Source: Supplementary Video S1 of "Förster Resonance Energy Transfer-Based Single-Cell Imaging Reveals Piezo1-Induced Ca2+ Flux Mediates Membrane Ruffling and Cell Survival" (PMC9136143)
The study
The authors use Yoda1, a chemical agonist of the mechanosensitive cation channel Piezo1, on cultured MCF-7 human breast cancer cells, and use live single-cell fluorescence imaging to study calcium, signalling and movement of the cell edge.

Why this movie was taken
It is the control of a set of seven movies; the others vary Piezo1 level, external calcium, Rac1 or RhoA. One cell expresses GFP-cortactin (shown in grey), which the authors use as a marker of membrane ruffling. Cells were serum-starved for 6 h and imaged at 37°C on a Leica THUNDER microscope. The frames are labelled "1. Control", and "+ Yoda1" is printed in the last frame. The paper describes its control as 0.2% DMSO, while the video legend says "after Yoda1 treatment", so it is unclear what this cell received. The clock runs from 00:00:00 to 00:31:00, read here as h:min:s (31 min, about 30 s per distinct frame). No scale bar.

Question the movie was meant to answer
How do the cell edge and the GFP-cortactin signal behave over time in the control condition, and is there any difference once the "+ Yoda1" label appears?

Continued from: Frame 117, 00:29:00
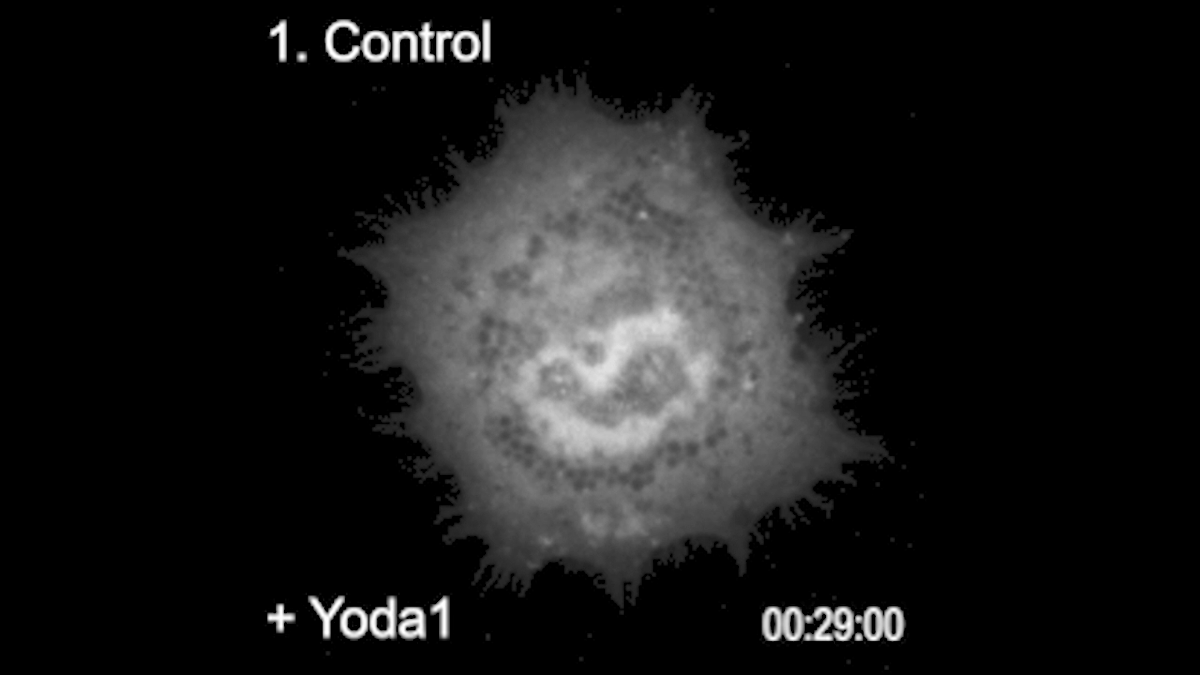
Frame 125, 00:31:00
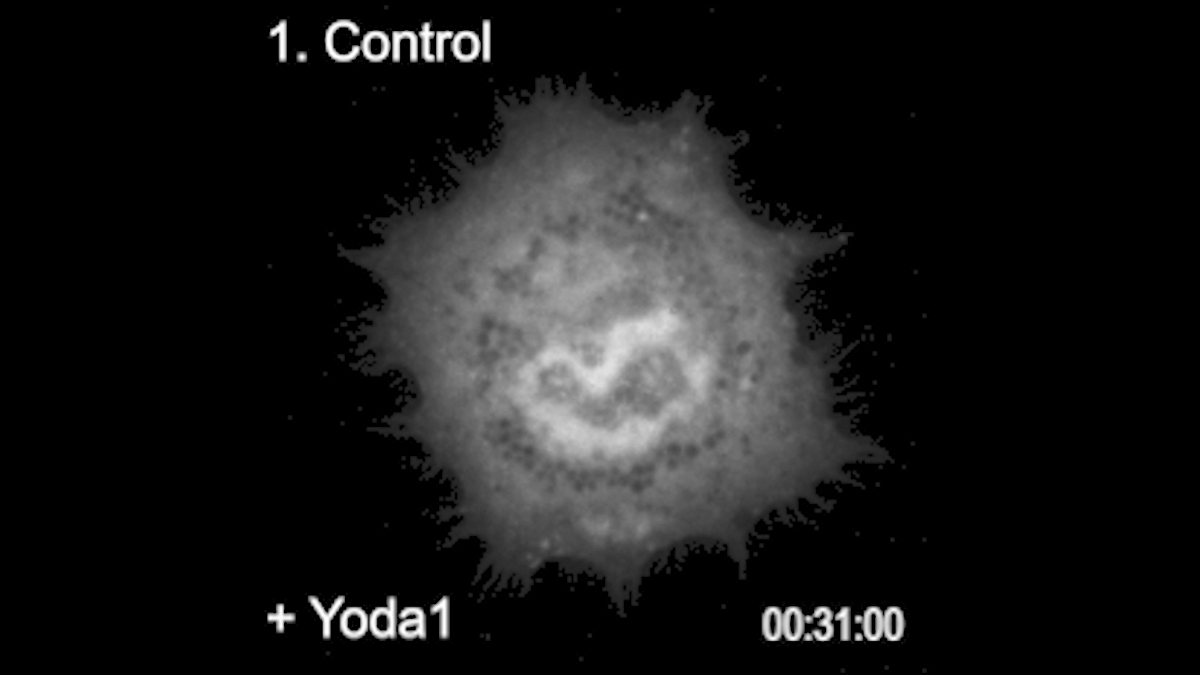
The cell ends spread and non-ruffling, 26 minutes after the label appears, but slightly drawn in on two flanks. Its main spikes persist, and no cortactin-rich band or lamella advances, so branched-actin assembly at the margin probably stayed weak throughout, against steady adhesion and cortical tension. The retracted arcs lie about 3% of the cell's width inside their starting positions, with retraction fibres outside them.

The compact cortactin focus beside the probable nucleus dips in contrast at 30:30 but is still distinct at the end, about as bright as at 28:00, so it has lasted at least five minutes and does not settle whether it is an actin-coated vesicle, a fold or an aggregate. The spot at the receding margin is bright at 30:00 and loses contrast only in the last frame, when organelles soften too, so defocus may explain it. The same applies to the smoother patch above the lowest spike.

Overall, this cell shows no ruffling or marginal cortactin recruitment after the label, only slow local retraction. That is compatible with DMSO; if it received Yoda1, any calcium entry failed to produce visible ruffling. One cell without a calcium readout cannot decide between these.

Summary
Cortactin stabilises Arp2/3-nucleated branches by bridging Arp2/3 to the new filament [PMC11102864]. Rac1 and Cdc42 are required to place it at the cell edge [PMC5675706], where branched actin pushes out lamellipodia and ruffles. This serum-starved MCF-7 cell stays spread and non-ruffling for 31 minutes, and most cortactin remains cytosolic and perinuclear. Its main spikes stay anchored through the unlabelled baseline (0:00–5:00) and the 26 minutes after "+ Yoda1" appears, probably because adhesions and cortical tension outweigh weak branched-actin assembly.

With stage drift removed, the edge is not wholly still. Two flanks draw in slowly, each by about 3% of the cell's width, and leave radial fibres that persist from minute to minute, as retraction fibres do. The spot-bearing side moves mainly between about 9:00 and 20:00, the flank beside the large spike opposite mainly between 21:00 and 29:00. Cortactin otherwise remodels in place: marginal streaks fade, a diffuse patch near the upper margin becomes oval and then breaks up, and a compact focus brightens from about 26:00 and persists to the end.

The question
In this control, the cell neither ruffles nor gathers cortactin into a marginal band before or after the label. Its footprint, measured inside the faint fringe, shrinks by less than 2%. In the companion movie labelled Yoda1, the cell's footprint grows by about 5% by 9:00 and 18% by 15:00, with bright ruffles. The local retraction here is gradual, with no step at 5:00, but the short baseline was steady until about 4:30–5:00. Vehicle or medium addition, illumination and spontaneous contraction therefore all remain possible causes.

The movie answers the descriptive question clearly for this cell, but only partly as a test of Yoda1. The treatment is uncertain, there is no calcium readout, the baseline is short and only one cell is shown. Quiet behaviour is expected with DMSO and contrasts with the companion Yoda1 cell. It would not by itself exclude Piezo1 activation: in A431 cells Yoda1 suppresses EGF-induced Rac1 activation and ruffling [PMC9012786].

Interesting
1. Two flanks retract between anchored spikes at different times, leaving retraction fibres, and one detached-looking spot ends up against the receding margin, where it brightens. This could be local contraction or failure to renew the lamella. Confidence is moderate to high for the retraction, low for its cause. Unthresholded membrane imaging with paxillin, with and without ROCK inhibition, would separate these.

2. A cortactin focus forms against a round organelle beside the probable nucleus and lasts at least five minutes (26:00 to the end). It could be actin assembling on an endosome, a small dorsal fold or an aggregate. Confidence is low, since focus fluctuates. Confocal stacks with F-actin and endosome markers, with and without Arp2/3 inhibition, would test this.

3. The probable nucleus is indented around a round body that repeatedly gains and loses definition, while the cortactin strip beside it straightens near 5:00 and then hooks around it again. A vacuole, Golgi or centrosomal region might press on or occupy the notch. Confidence is moderate for the indentation, low for the body's identity and any real deformation. DNA, lamin, Golgi and membrane dyes imaged in three dimensions would help.

